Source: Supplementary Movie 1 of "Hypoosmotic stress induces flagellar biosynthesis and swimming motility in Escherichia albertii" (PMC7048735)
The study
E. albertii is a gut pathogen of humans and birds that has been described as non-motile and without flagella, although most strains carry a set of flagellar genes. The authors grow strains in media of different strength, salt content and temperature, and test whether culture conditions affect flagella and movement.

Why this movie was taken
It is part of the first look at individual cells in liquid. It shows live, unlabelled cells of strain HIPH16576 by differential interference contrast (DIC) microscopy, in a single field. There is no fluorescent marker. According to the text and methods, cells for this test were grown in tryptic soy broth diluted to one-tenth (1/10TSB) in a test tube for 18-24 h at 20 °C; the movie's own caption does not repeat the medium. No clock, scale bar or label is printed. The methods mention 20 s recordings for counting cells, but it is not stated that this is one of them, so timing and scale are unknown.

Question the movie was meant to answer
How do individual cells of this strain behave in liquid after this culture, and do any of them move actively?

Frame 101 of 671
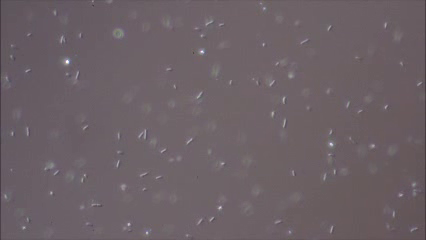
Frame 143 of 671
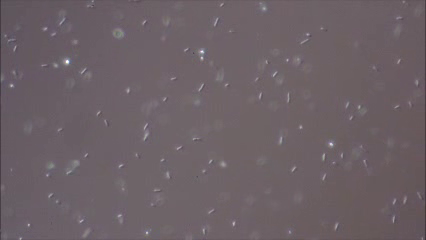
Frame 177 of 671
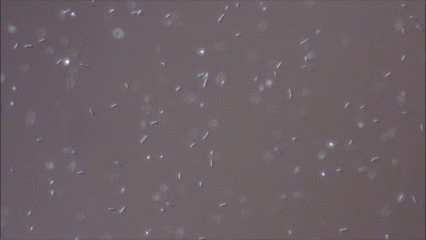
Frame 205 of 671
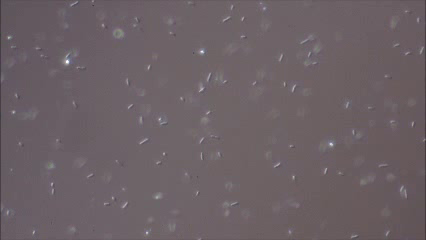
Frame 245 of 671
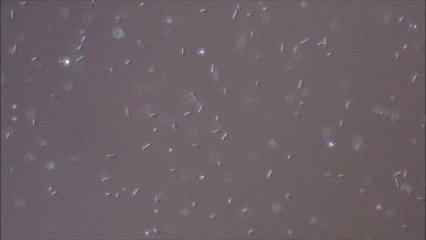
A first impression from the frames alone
One long cell rocks with a steady beat for hundreds of frames but barely travels. Seen: the contact sheets show a long rod at nearly the same place from about frame 96 to 517, moving only a few body lengths in total. The notes describe it swinging between upright and shallow diagonal about every 22 frames near frames 323-443. Its identity across the gaps between frames is inferred. Known: a long rod should turn slowly and irregularly by heat. Inference: motor torque reaches the body but yields little net thrust. Possible causes are bundles that oppose each other along a predivisional cell, one stubby or off-axis filament, or weak attachment to the glass. Torque without travel is a state that a simple motile/non-motile count would miss.

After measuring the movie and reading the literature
Slow bacterium rocks rhythmically while creeping forward
A long E. albertii cell really does rock about 30 degrees each way roughly every 22 frames, but at least three other cells do the same and it creeps forward about three body lengths meanwhile, which fits ordinary body roll of a slow swimmer better than a special stalled state, although the cause was not tested.

What cannot be tested comes first. The movie has no killed cells, stained flagella, clock or scale, and I had every second frame. The rocking is seen; its cause is inferred.

The rocking is real. A long rod left of centre swings between nearly upright and a shallow diagonal, about eight times between frames 255 and 445, with a 22-frame period and roughly 30 degrees either way. None of 600 autoregressive or 600 random-walk simulations was as regular. But the beat does not span frames 96-517 as claimed: it is irregular before 255 and weak after 445, and identity before 173 rests on eye alone.

'Barely travels' is overstated. While rocking, the cell moves 27 pixels, about three body lengths, along the midline of its rocking (67 against 66-68 degrees). Stuck debris does not move, and neighbours mostly drift the other way. It ranks 18th slowest of 46 trackable cells, though my tracker loses fast swimmers.

It is not alone. My first screen found 12 rhythmic cells in 46. That was optimistic: repeating the window search inside the simulations leaves 10 of 46 against the autoregressive model, and 4 of 46, this cell included, against both models.

I favour the familiar explanation at about 70 percent: the body of a slow swimmer counter-rotates against its flagella and its axis wobbles on a cone. The rod is shorter, brighter and faster on the counter-clockwise swing than at the same angle returning, as a tilted cone would look; a simulated rolling shutter does not produce this. Several checks did not help this reading. Movement along the body axis is just as common in non-rhythmic cells (25 of 34 against 10 of 12), and advance per cycle is not distinctive. Roll rate does not track speed. The counter-clockwise bias is shared by 71 of 86 other cells, while 2 of 12 rhythmic cells, one among the best four, lack it. It may be a population-wide handed roll or an optical effect.

The nearest opened paper, on Salmonella, describes wobble from the bundle pushing the body off axis; E. coli with many filaments wobbles too, apparently from poor bundles; trapped E. coli roll near 10 Hz. The source text and all three figures report swimming, tumbling and percentages, not rocking.

What is left as new is small: a single-cell measurement of slow rocking in one E. albertii strain, in 4 of 46 cells. Whether weak motors, poor bundles or wall drag slow the roll, and whether it is a distinct low-thrust state, needs killed cells, a known frame rate and stained flagella.

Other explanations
1. Motor torque with weak thrust (opposed bundles, stubby or off-axis filament), a special case of driven rocking: about 15%. For: large cone, slow rate. Against: 27 px net advance along its axis and ordinary speed among trackable cells (18th slowest of 46). Needs stained flagella; not possible here.
2. Weak attachment to glass: about 5%. Against: the whole centroid moves 27 px while debris stays within 0.6 px. A sliding tether is not excluded.
3. Thermal rocking or shear flow: about 5%. Against: p about 0.002 against both nulls. But these are model nulls; a killed-cell test is missing, and flow in the slide could turn a passive rod. Flow would give tumbling orbits rather than a +/-30 deg rhythm (inference).
4. Confused identities: about 2% for 255-445, higher at 97-173 and after 445.
5. Codec or camera artefact: about 3%. The file has a refresh pulse every 12 movie frames, close to half of 22, but target intervals vary from 20 to 26 and the other three cells have periods of 14, 23 and 25, with a swing of about 60 deg in the target. Rolling shutter in synthetic rods gave about 0.1% length asymmetry versus 4% in the target. DIC hides rods at 120-180 deg, limiting which cells can be followed.

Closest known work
NEAREST OPENED: PMC6126814 (passages), Salmonella hook-length study. Same: bodies counter-rotate and wobble because the bundle pushes off axis; speed, body rotation and distance per rotation are measured. Differs: species, population flicker spectra, no single-cell rocking traces.
PMC7522084 (passages): E. coli ATCC10798 cells with many filaments wobble, apparently from deficient bundles. Same kind of motion; no period in the passage returned.
PMC3917375 (passages): body roll of about 10 Hz marks runs in trapped E. coli; here slower (if 30 frames/s) and free.
PMC7003939 (passages): E. albertii swimming and tumbling scored by percentage; no wobble in the passages returned.
PMC7940165 (abstract opening only): simulated flagellar arrangements in elongated bacteria.
The Darnton paper, known from memory, was not available.
LEFT AS NEW: only a single-cell measurement of slow rhythmic rocking in E. albertii, in 4 of 46 cells of one movie.

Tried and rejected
Steady beat over all of 96-517: rejected, regular only in 255-445. Immobile cell: rejected. Uniqueness: rejected, 4 of 46 pass both nulls. My own first count of 12 of 46: cut after scan correction. Axial travel as a mark of rocking cells: dropped, 10/12 vs 25/34. Advance per roll as support: dropped, not specific. Speed difference of rhythmic cells: none shown (0.20 vs 0.33 px/frame, p=0.40). Link with length: none shown (rho -0.20, p=0.54, n=12). Length asymmetry as proof for this cell: dropped. Predivisional cell or bundle arrangement: cannot be tested here.

